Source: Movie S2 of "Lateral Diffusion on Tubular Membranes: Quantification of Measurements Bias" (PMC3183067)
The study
The authors use single particle tracking, computer simulations, artificial membrane tubes and living neurons to examine how lateral diffusion is measured on tubular membranes.

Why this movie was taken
It is an example of the raw tracking data on living cells. Cultured rat hippocampal neurons were transfected with GFP-GPI, a GFP anchored in the outer leaflet of the plasma membrane. A quantum dot (QD) carrying an anti-GFP antibody labels GFP-GPI. Grey: GFP-GPI fluorescence image of a stretch of neurite, used as background. Red: the QD. White line: the trajectory obtained by tracking the QD. Single QDs blink. Single panel, two-dimensional widefield imaging at 37°C. The QD was tracked for 4 s at 66 Hz (about 15 ms per frame); the movie is shown at half real speed. No clock or scale bar is visible in the frames supplied; the camera pixel size is 167 nm, and the visible square blocks appear to be camera pixels. Neurites recorded in the study were 75–550 nm wide.

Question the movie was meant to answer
How does a single QD-labelled GFP-GPI move on a neurite over a few seconds, and what path does it trace relative to the neurite?

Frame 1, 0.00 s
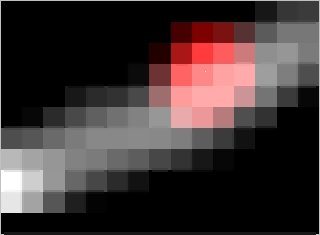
A single GFP-GPI is about to be followed as it diffuses over the surface of a living neurite, essentially a narrow tube of plasma membrane. GFP-GPI has no transmembrane or cytoplasmic part. Its lipid anchor sits only in the outer leaflet, so it cannot bind the cytoskeleton directly, although membrane obstacles and lipid organisation may still slow it. Thermal motion should carry it both along the tube and around its circumference. The camera sees only a flat projection, so travel around the tube is compressed into small sideways shifts, and steps over the top or underside look shorter than they are. The experiment asks what path such a molecule traces.

GFP-GPI outlines about 2.5 µm of continuous neurite, and its much stronger signal at one end probably reflects more membrane there, such as a swelling or a contact with another process. The QD is emitting, and its roughly 0.7 µm spot is optical blur around one nanometre-scale label, not a membrane domain. The first tracked position, a white point, lies toward one flank of the neurite, as expected for a molecule on the side of the tube, though a small misalignment between the two images could also shift it. No motion can be judged yet.

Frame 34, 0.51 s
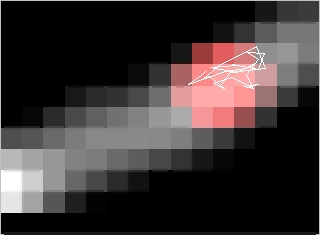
The GFP-GPI is diffusing in the outer leaflet, driven by thermal collisions with no sustained direction. It first steps slightly toward the brighter end of the neurite, reverses, then shuttles back and forth, repeatedly revisiting the same membrane. After about 0.5 s the track spans roughly 0.7 µm along the neurite and 0.3 µm across it, yet the QD is back near its start. These reversals argue against steady motor transport or membrane flow, and the spread exceeds the tens of nanometres of localisation error expected for a bright QD, so the molecule is not immobilised.

The sideways excursions, including one toward the opposite flank around 0.3 s, probably include movement around the tube, but a projection cannot distinguish its top from its underside. A long straight segment of about 0.35 µm, heading toward the dimmer end, is not one thermal step: it bridges 0.40 to 0.46 s. The QD was not dark then. Its signal nearly doubled and its spot broadened, perhaps because a second QD lit up nearby, so those positions are missing from the track. Half a second is too short to tell whether the limited stretch explored reflects barriers or chance.

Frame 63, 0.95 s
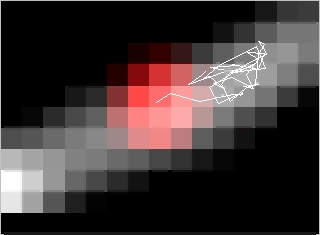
The GFP-GPI is still diffusing randomly, and it now leaves the stretch of membrane it kept revisiting. It first darts about 0.35 µm toward the brighter end and onto the opposite flank at 0.52–0.55 s, just beyond its earlier range, and is back by 0.57 s; the drawn line omits this trip. It then stays toward the dimmer end from about 0.61 to 0.80 s. From about 0.89 s it travels roughly 0.65 µm toward the brighter end in about 60 ms, crossing to the first flank. The range explored along the neurite grows to about 1 µm.

The brief outing and the later escape weaken the idea of a firm barrier on that side; the earlier confinement was probably chance, although a leaky obstacle remains possible. A few same-direction steps are expected in a random walk, and the run is far faster than typical motor transport. The flank-to-flank shifts fit movement around the tube, over an unseen face. At 0.64–0.71 s the signal near the dimmer end roughly doubles and broadens, perhaps from a second QD, and no positions are drawn, so the true reach on that side is uncertain.

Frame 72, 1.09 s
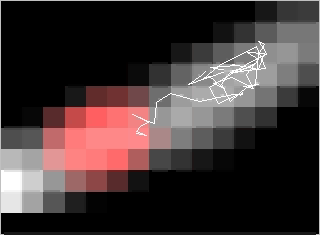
The GFP-GPI keeps diffusing, and its long run toward the brighter end gives way to short, turning steps before another large displacement. Between 0.95 and about 1.07 s it steps across the neurite, doubles back, then loops to a point just past the midline, a net shift of only about 0.2 µm along and 0.2 µm across. By 1.09 s the QD spot has jumped about 0.3 µm further toward the brighter end, although the line does not yet include that position.

This pause followed by a jump is expected of thermal motion, and it argues against steady motor transport or flow, which would give more even progress. A brief encounter with a membrane obstacle could also have slowed it, but so short a pause cannot show that. The shift from one flank past the midline probably includes movement around the tube, with its true path length shortened by projection. Counting the jump, the molecule has now explored roughly 1.4–1.5 µm of neurite, further weakening the case for confinement to its starting stretch.

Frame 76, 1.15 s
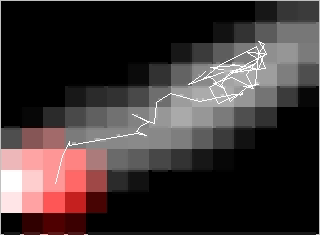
The GFP-GPI keeps diffusing in the outer leaflet, now reaching membrane beside the bright end of the neurite. Since about 1.07 s it has covered roughly 0.7 µm along the tube. Because the QD spot lay midway at 1.09 s, the straight segment spans at least two displacements rather than one leap. The molecule then barely moves at 1.12 s, about 30 nm and close to localisation error, before moving about 0.13 and then 0.22 µm toward the opposite flank and slightly further along.

This turn from lengthwise to crosswise travel, with a near-pause between, fits a two-dimensional random walk on a tube. The sideways part probably includes movement around the surface, though a widening of the neurite near the bright end could also offer room for it. The explored length is now nearly 2 µm, so the starting stretch plainly did not trap the molecule. Whether the brighter region slows or retains it cannot yet be judged.

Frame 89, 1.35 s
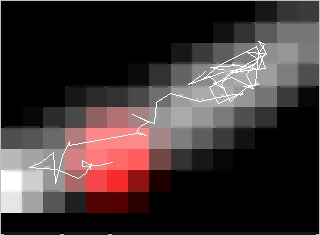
The GFP-GPI keeps diffusing and has reversed, so the bright end of the neurite did not hold it. Just after 1.15 s it steps about 0.24 µm back across the neurite, then moves about 0.2 µm further toward the bright end, its furthest point yet. By 1.21 s it has turned back, and by 1.26 s it is well on its way toward the dimmer end. It then makes a tight loop of about 60 nm, only slightly larger than localisation error, until about 1.32 s, before moving off again. The net return is about 0.6 µm.

This reversal further weakens steady transport or flow. The loop could be chance or a brief encounter with an obstacle. The return runs nearer the opposite flank, roughly 0.2 µm from the outward path, which had stayed close to the midline. The molecule has therefore probably moved partly around the tube as well as along it, although the projection cannot show whether it passed over the top or underneath.

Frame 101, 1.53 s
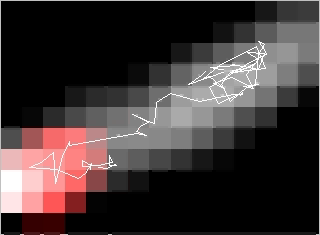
The GFP-GPI stops its return toward the dimmer end and diffuses locally on the opposite flank, then moves back toward the bright end. From 1.35 to about 1.50 s, the QD spot shifts back and forth along the neurite, first toward the bright end, then away, then partly back, within about 0.3 µm. By 1.53 s it has moved another 0.3 µm toward the bright end, onto membrane visited around 1.15–1.2 s.

Such revisiting is expected because a narrow tube leaves little choice but forward or back, so a random walker often retraces its path. Another reversal further disfavours steady transport. The quiet spell could be chance or a weak, transient obstacle; its shifting position argues against firm immobilisation. Little sideways travel is evident, though motion over the top or underside could be hidden. The return does not establish attraction to the bright end. The drawn line leaves out the swing at 1.41–1.44 s and the latest move, so here it understates how far the molecule went.

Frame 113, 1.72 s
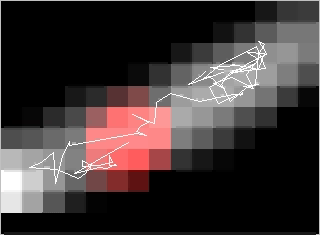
The GFP-GPI keeps diffusing back and forth along the tube, with no lasting hold near the bright end. By 1.56 s it has moved back about 0.15 µm toward the dimmer end. By 1.59 s it has swung about 0.25 µm across to the first flank and slightly toward the bright end, and by 1.66 s it again reaches about its furthest point there. It then turns and, between 1.69 and 1.72 s, moves almost 0.6 µm toward the dimmer end, reaching the middle of the neurite.

At 1 µm²/s, assumed here as a round and rather fast value (other GPI-anchored proteins had medians of 0.37–0.90 µm²/s while mobile, PMC5691105), about 0.25 µm along the tube would be usual in 30 ms. This molecule's lengthwise steps so far average about 0.7 µm²/s. The move is therefore uncommon but plausible without a motor. The sideways swings probably include movement around the tube. Between 1.59 and 1.62 s it shifts by under 0.1 µm and back, too little to suggest binding. The line omits the excursion toward the bright end, so the drawn track understates the membrane explored.

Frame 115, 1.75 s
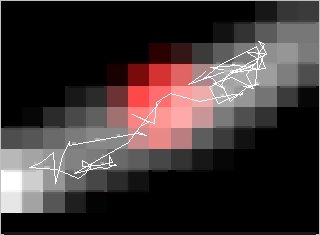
The GFP-GPI keeps diffusing away from the bright end of the neurite, in a second run of steps in the same direction. In two successive moves of about 0.2 µm each, it travels roughly 0.35 µm along the tube while crossing about 0.2 µm, from just on the opposite side of the midline to the first flank. It thereby rejoins membrane it crossed on its outward trip around 0.95 s. The oblique path probably combines travel along the tube with movement around it, though the projection cannot show over which face.

Together with the preceding moves, it has gone about 0.9 µm along the neurite in roughly 60 ms. At the 1 µm²/s assumed earlier, about 0.35 µm would be typical, so this is an unusual run, though not impossible among so many intervals. Its speed, above 10 µm/s, far exceeds typical motor transport. No barrier stopped it from leaving the bright end.

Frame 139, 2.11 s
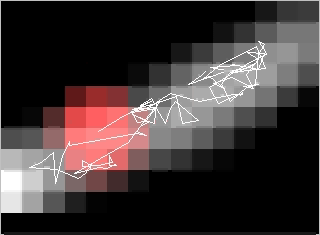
The GFP-GPI lingers on one patch of membrane, then escapes and resumes large random moves in both directions. Until about 1.93 s it makes short hairpins and loops within roughly 0.2 µm, on the first flank near the midline. At the 1 µm²/s assumed earlier, about 0.6 µm along the tube would be typical for that time. Chance or transient slowing by an obstacle could explain the lag. The patch overlaps the pause before 1.07 s, hinting at a local feature, though two visits cannot establish one.

By 1.99 s it has moved about 0.5 µm, toward the dimmer end and across to the opposite flank. It zigzags back by 2.05 s, with crosswise swings of about 0.2 µm that probably include travel around the tube. By 2.11 s it has gone nearly 0.5 µm toward the bright end along the first flank, a parallel lane to its earlier paths there. Leaving in both directions argues against firm binding or directed transport.

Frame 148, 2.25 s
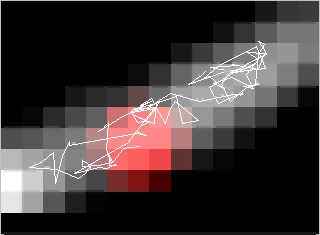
The GFP-GPI crosses from one flank of the neurite to the other, making this one of the clearest signs so far of diffusion around the tube as well as along it. Until about 2.18 s it stays within roughly 0.1 µm on the first flank, after backing slightly away from the bright end. By 2.21 s it has moved about 0.3 µm across and slightly toward the bright end, reaching the opposite flank. It then reverses and travels about 0.25 µm along that side toward the dimmer end by 2.25 s.

If these positions lie on opposite sides of a roughly round tube, the molecule's path over the hidden curve was probably nearer 0.45 µm, about half the circumference. At the 1 µm²/s assumed earlier, that is a large but plausible thermal excursion for about 30 ms. The projection cannot show whether it went over the top or underneath. Reversing again away from the bright end further disfavours attraction or transport toward it.

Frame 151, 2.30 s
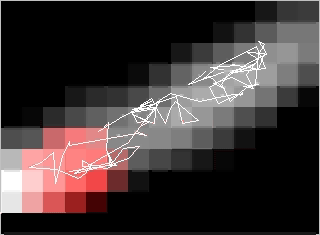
The GFP-GPI reverses yet again and diffuses back toward the bright end, following the opposite flank it had just reached. Over about 45 ms it covers nearly 0.6 µm, mostly along the tube, in successive moves of roughly 0.13, 0.15 and 0.3 µm. At the 1 µm²/s assumed earlier, about 0.3 µm along the tube would be typical for that time, so this run is large but unsurprising among so many intervals. Its unequal steps and its speed, above 10 µm/s, are unlike motor transport.

The route passes through the stretch where the molecule looped and lingered at about 1.26–1.50 s, this time with no visible delay. That favours chance or a transient encounter over a fixed trap there, although it could have passed on the other face of the tube, which the projection cannot show. It remains about 0.3 µm short of its furthest point, so it is retracing membrane already explored.

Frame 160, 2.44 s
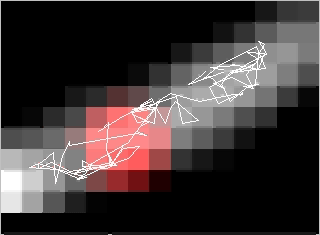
The GFP-GPI comes back to the bright end of the neurite, its third approach after those near 1.20 and 1.66 s, then reverses and diffuses back toward the dimmer end. It moves about 0.2 µm further by 2.33 s, close to its earlier limit, and barely shifts by 2.34 s. It has turned by 2.36 s, swings onto the opposite flank by 2.39 s, and continues along the tube. By 2.44 s the molecule has gone about 0.7 µm back along the neurite and lies between the opposite flank and the midline. At the 1 µm²/s assumed earlier, about 0.4–0.45 µm would be typical for that time, so this is a large but ordinary thermal excursion.

Turning repeatedly near the same place could reflect a partial barrier where the neurite changes shape, but three reversals are easily due to chance. Departing promptly each time argues against capture by the bright region. The swing onto the opposite flank probably includes movement around the tube.

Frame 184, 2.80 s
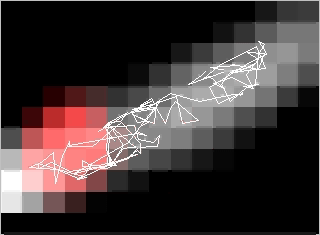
The GFP-GPI switches to mostly crosswise diffusion, repeatedly moving between the flanks while making little headway along the tube, before it heads again toward the bright end. It is on the first flank by 2.45 s, then drifts toward the dimmer end and back onto the opposite flank by 2.51 s. Just after 2.56 s it moves about 0.3 µm onto the first flank and stays there until about 2.64 s; by 2.68 s it has returned about as far to the opposite one. It slides roughly 0.25 µm toward the dimmer end by 2.74 s. By 2.80 s it has gone about 0.5 µm toward the bright end and back onto the first flank, rejoining membrane visited around 1.12 s.

These crossings strengthen the case for travel around the tube. At the assumed 1 µm²/s, about 0.35 µm is typical per direction in 60 ms, so they are plausible thermal moves over unseen curvature. Because the neurite's width caps sideways displacement, the projection should increasingly understate this motion over longer intervals. The lengthwise delay could be chance or a leaky obstacle, but the mobile track argues against firm binding.

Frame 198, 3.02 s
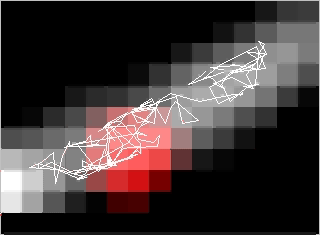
The GFP-GPI lingers on the first flank near the bright end, then diffuses across to the opposite flank and starts back toward the dimmer end. It makes a false start, moving about 0.25 µm toward the dimmer end by 2.82 s, but has undone this by 2.88 s and shifts only slightly by 2.91 s. By 2.93 s it has moved about 0.3 µm, almost purely crosswise, to the opposite flank. It then follows that side, slowly until 2.99 s and by a further 0.2 µm by 3.02 s, dimming briefly at 2.97 s as the QD blinks.

This further flank-to-flank passage again supports movement around the tube, by an unseen face. The net lengthwise change is about 0.4 µm, whereas 0.65 µm would be typical for 0.22 s at the assumed 1 µm²/s, so the brief lingering needs no trap. Leaving the bright-end region once more again argues against lasting capture there, though brief slowing remains possible.

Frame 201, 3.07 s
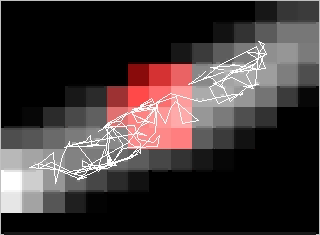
The GFP-GPI keeps diffusing toward the dimmer end, but leaves the opposite flank and crosses to the first one. It moves in the same oblique direction in successive steps of roughly 0.14, 0.13 and 0.2 µm, the last mostly crosswise. In about 45 ms this adds up to about 0.3 µm along the neurite and a similar distance across it. At the assumed 1 µm²/s, about 0.3 µm in each direction is typical, so the run needs no driving force.

Another crossing so soon after the last one further supports diffusion around the tube. The path over the hidden curve was probably longer than its projection, but the face it used remains unknown. The molecule rejoins much-visited membrane on the first flank in mid-neurite. Whether it lingers there will help test whether a local feature slows it.

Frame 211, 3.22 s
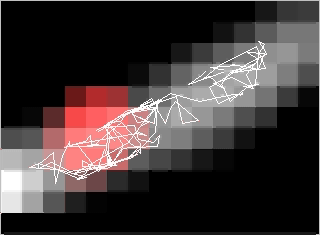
The GFP-GPI lingers on the first flank in mid-neurite, then moves on quickly toward the bright end. Until about 3.19 s it makes only small moves: under 0.1 µm toward the dimmer end by 3.10 s, then a gradual return and drift of roughly 0.2 µm the other way. By 3.22 s it has gone about 0.3 µm further, almost entirely along the tube.

At the assumed 1 µm²/s, about 0.5 µm along the tube would be typical for the slow phase, but its net shift is only about 0.2 µm. This is the third slow spell on roughly this patch, after those before 1.07 s and around 1.75–1.93 s, which modestly strengthens the hint of a local obstacle or weak, transient interaction. Chance remains plausible, especially on such often-visited membrane, and the drift and prompt exit argue against firm binding. Movement over the top or underside could also be hidden by projection.

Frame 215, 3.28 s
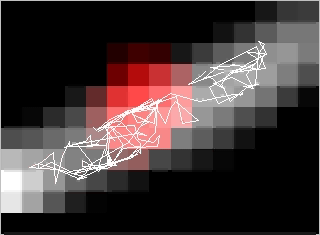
The GFP-GPI pauses on the first flank, then reverses and diffuses back toward the dimmer end, almost retracing the path it had just taken. Until about 3.25 s it shifts by only about 50 nm, close to localisation error. It then moves about 0.15 µm by 3.26 s and a further 0.2–0.25 µm by 3.28 s, with little sideways travel. At the assumed 1 µm²/s, about 0.35 µm along the tube is typical for 60 ms, so a net return of nearly 0.4 µm is ordinary thermal motion.

An out-and-back trip within about 0.1 s again disfavours transport or flow, and two still frames need no binding. Staying on one flank suggests little net movement around the tube, though a trip over the top or underside and back could be hidden. The molecule is again at or near the mid-neurite patch where it has lingered three times; this quick return could reflect chance as easily as any local retention.

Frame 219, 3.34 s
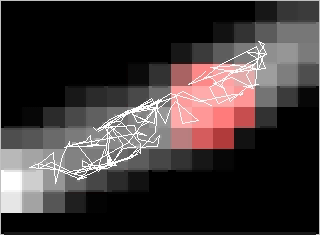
The GFP-GPI keeps diffusing toward the dimmer end and reaches the edge of the stretch where it began, apparently for the first time since leaving around 0.9 s. It advances along the first flank in three small moves of about 0.1 µm each until 3.33 s. It then steps about 0.25 µm obliquely across the midline toward the opposite flank, so this last step probably includes movement around the tube.

The net lengthwise shift is about 0.45–0.5 µm, against 0.35 µm typical for 60 ms at the assumed 1 µm²/s, so thermal motion suffices. The molecule runs close to the sparse part of its track that links the starting stretch to mid-neurite. Now that it has passed this link in both directions, a one-way or firm barrier there is unlikely, and the sparse sampling could simply be chance. Its easy exit from the mid-neurite patch also argues against lasting retention there.

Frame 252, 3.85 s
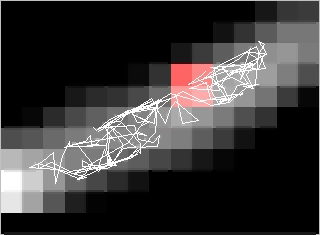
The GFP-GPI re-enters its starting stretch and diffuses back and forth there, while its QD blinks. Nothing is detectable for most of 3.36–3.42 s, with one faint flash, and again at 3.46–3.51 s. The signal returns each time within a few tenths of a micrometre of where it was lost, which fits blinking rather than detachment; positions during the dark spells are unknown. Between them the molecule is on the opposite flank at 3.43 s and the first flank at 3.45 s. It then appears about 0.4 µm toward the dimmer end, close to its earlier limit, by 3.54 s. It works back toward the link with mid-neurite, spending roughly 3.66–3.76 s mostly nearer the opposite flank. By 3.85 s, with the QD dim again, it sits near the first flank at that link. These crossings again probably include travel around the tube.

Within 0.5 s the molecule explores only about 0.6 µm along the neurite and ends roughly 0.1 µm along from where it was, whereas about 1 µm would be typical at the assumed 1 µm²/s. A leaky obstacle at the link, perhaps crowded or cytoskeleton-anchored proteins, could cause such a second long stay, but chance remains the simpler reading.

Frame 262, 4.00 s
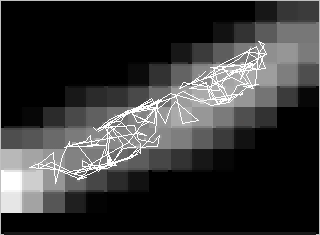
The GFP-GPI crosses the neurite once more before the QD goes dark. At 3.88 s it is still on the first flank, at the link with mid-neurite. The spot is drawn out across the neurite at 3.89 s, probably by motion during the exposure. By 3.91 s it has reached the opposite flank, about 0.25 µm across and just under 0.2 µm along the tube, so it probably travelled partly around an unseen face. The QD then goes dark, apart from a faint flash at the same place at 3.99 s. If that flash is not a repeated image, the QD is still attached and merely blinking.

Over 4 s the molecule has wandered about 2 µm along the neurite, with no net drift per step and many reversals and flank-to-flank moves. Its lengthwise motion corresponds to roughly 0.7 µm²/s over 30–80 ms, slower than the 1 µm²/s assumed so far. Its crosswise spread stops growing after about 0.1 s, as expected when the tube's width, near 0.4 µm, caps the projection. That supports a random walk around and along a tube. A free walk at this rate would typically explore 3–3.5 µm, and 2 µm lies toward the low end of what chance gives. Leaky obstacles are possible but not needed.

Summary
GFP-GPI sits in the outer leaflet of the neurite membrane by a lipid anchor, so thermal motion can carry it along and around this narrow tube. The QD-labelled molecule shuttled within a starting stretch until about 0.9 s, apart from a brief outing at 0.52–0.55 s, then travelled toward the bright end and reached it near 1.2 s. It approached the same limit again near 1.66 and 2.33 s, leaving promptly each time, and lingered in mid-neurite around 1.75–1.93 s. Between about 2.4 and 3.1 s it repeatedly moved from flank to flank. It re-entered the starting stretch at about 3.35 s and stayed near there, blinking off several times, until the QD went dark after 3.92 s except for a faint flash at 3.99 s.

The molecule explored about 2 µm of neurite. Its steps show no net drift, and its frequent reversals and unequal steps fit thermal diffusion and argue against steady transport or firm binding. Lengthwise motion corresponds to roughly 0.7 µm²/s over 30–80 ms (about 0.55–0.9, from one track), somewhat below the 1 µm²/s assumed in the notes. A free walk at that rate would usually cover more than 2 µm, though 2 µm is within the low end of chance.

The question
The movie largely answers this. The molecule moves irregularly back and forth, tracing a path that follows the neurite's axis and fills a band 0.3–0.4 µm wide, as the full track at 4.00 s shows. Comparing 0.00, 1.35, 2.25, 3.07 and 4.00 s shows the lengthwise travel and return. Flank-to-flank moves by 2.21, 2.45, 2.51, 2.58, 2.68, 2.93, 3.07 and 3.91 s support movement around the tube. Lengthwise mean squared displacement keeps rising for a few tenths of a second, whereas crosswise displacement is smaller from the first step and stops growing after about 0.1 s. That is what projecting diffusion on a tube about 0.4 µm wide should do, so a flat two-dimensional analysis would underestimate mobility. The projection hides which face was used. Blinks, positions left out of the line and moments when another QD may have overlapped mean that one track cannot give a precise coefficient or prove unhindered diffusion.

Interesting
1. The track narrows to a few passages between the starting stretch and mid-neurite, crossed only about 4 times at its sparsest against 8–20 nearby. A leaky obstacle or constriction could cause this, but more than half of simulated free walks of this length in the same stretch show a gap as sparse, so confidence is very low. Simulations of the axon's actin rings found that they alone do not limit outer-leaflet proteins, unless anchored proteins form a fence (PMC6497228). Many QDs tracked there, before and after actin disruption, would test it.

2. The molecule is found mostly along the two flanks: over 80% of its positions lie more than 0.07 µm from the midline. A cylinder seen from above has more surface per projected width at its edges, so tube geometry probably explains this. Confidence is moderate. Three-dimensional tracking would separate geometry from true preferred lanes.

3. The molecule turned back three times near the bright end (about 1.2, 1.66 and 2.33 s). A swelling, junction or partial barrier could reflect it, but confidence is very low and this view may have been chosen to contain the track. Crossing rates of many molecules, combined with electron microscopy of the site, would tell.

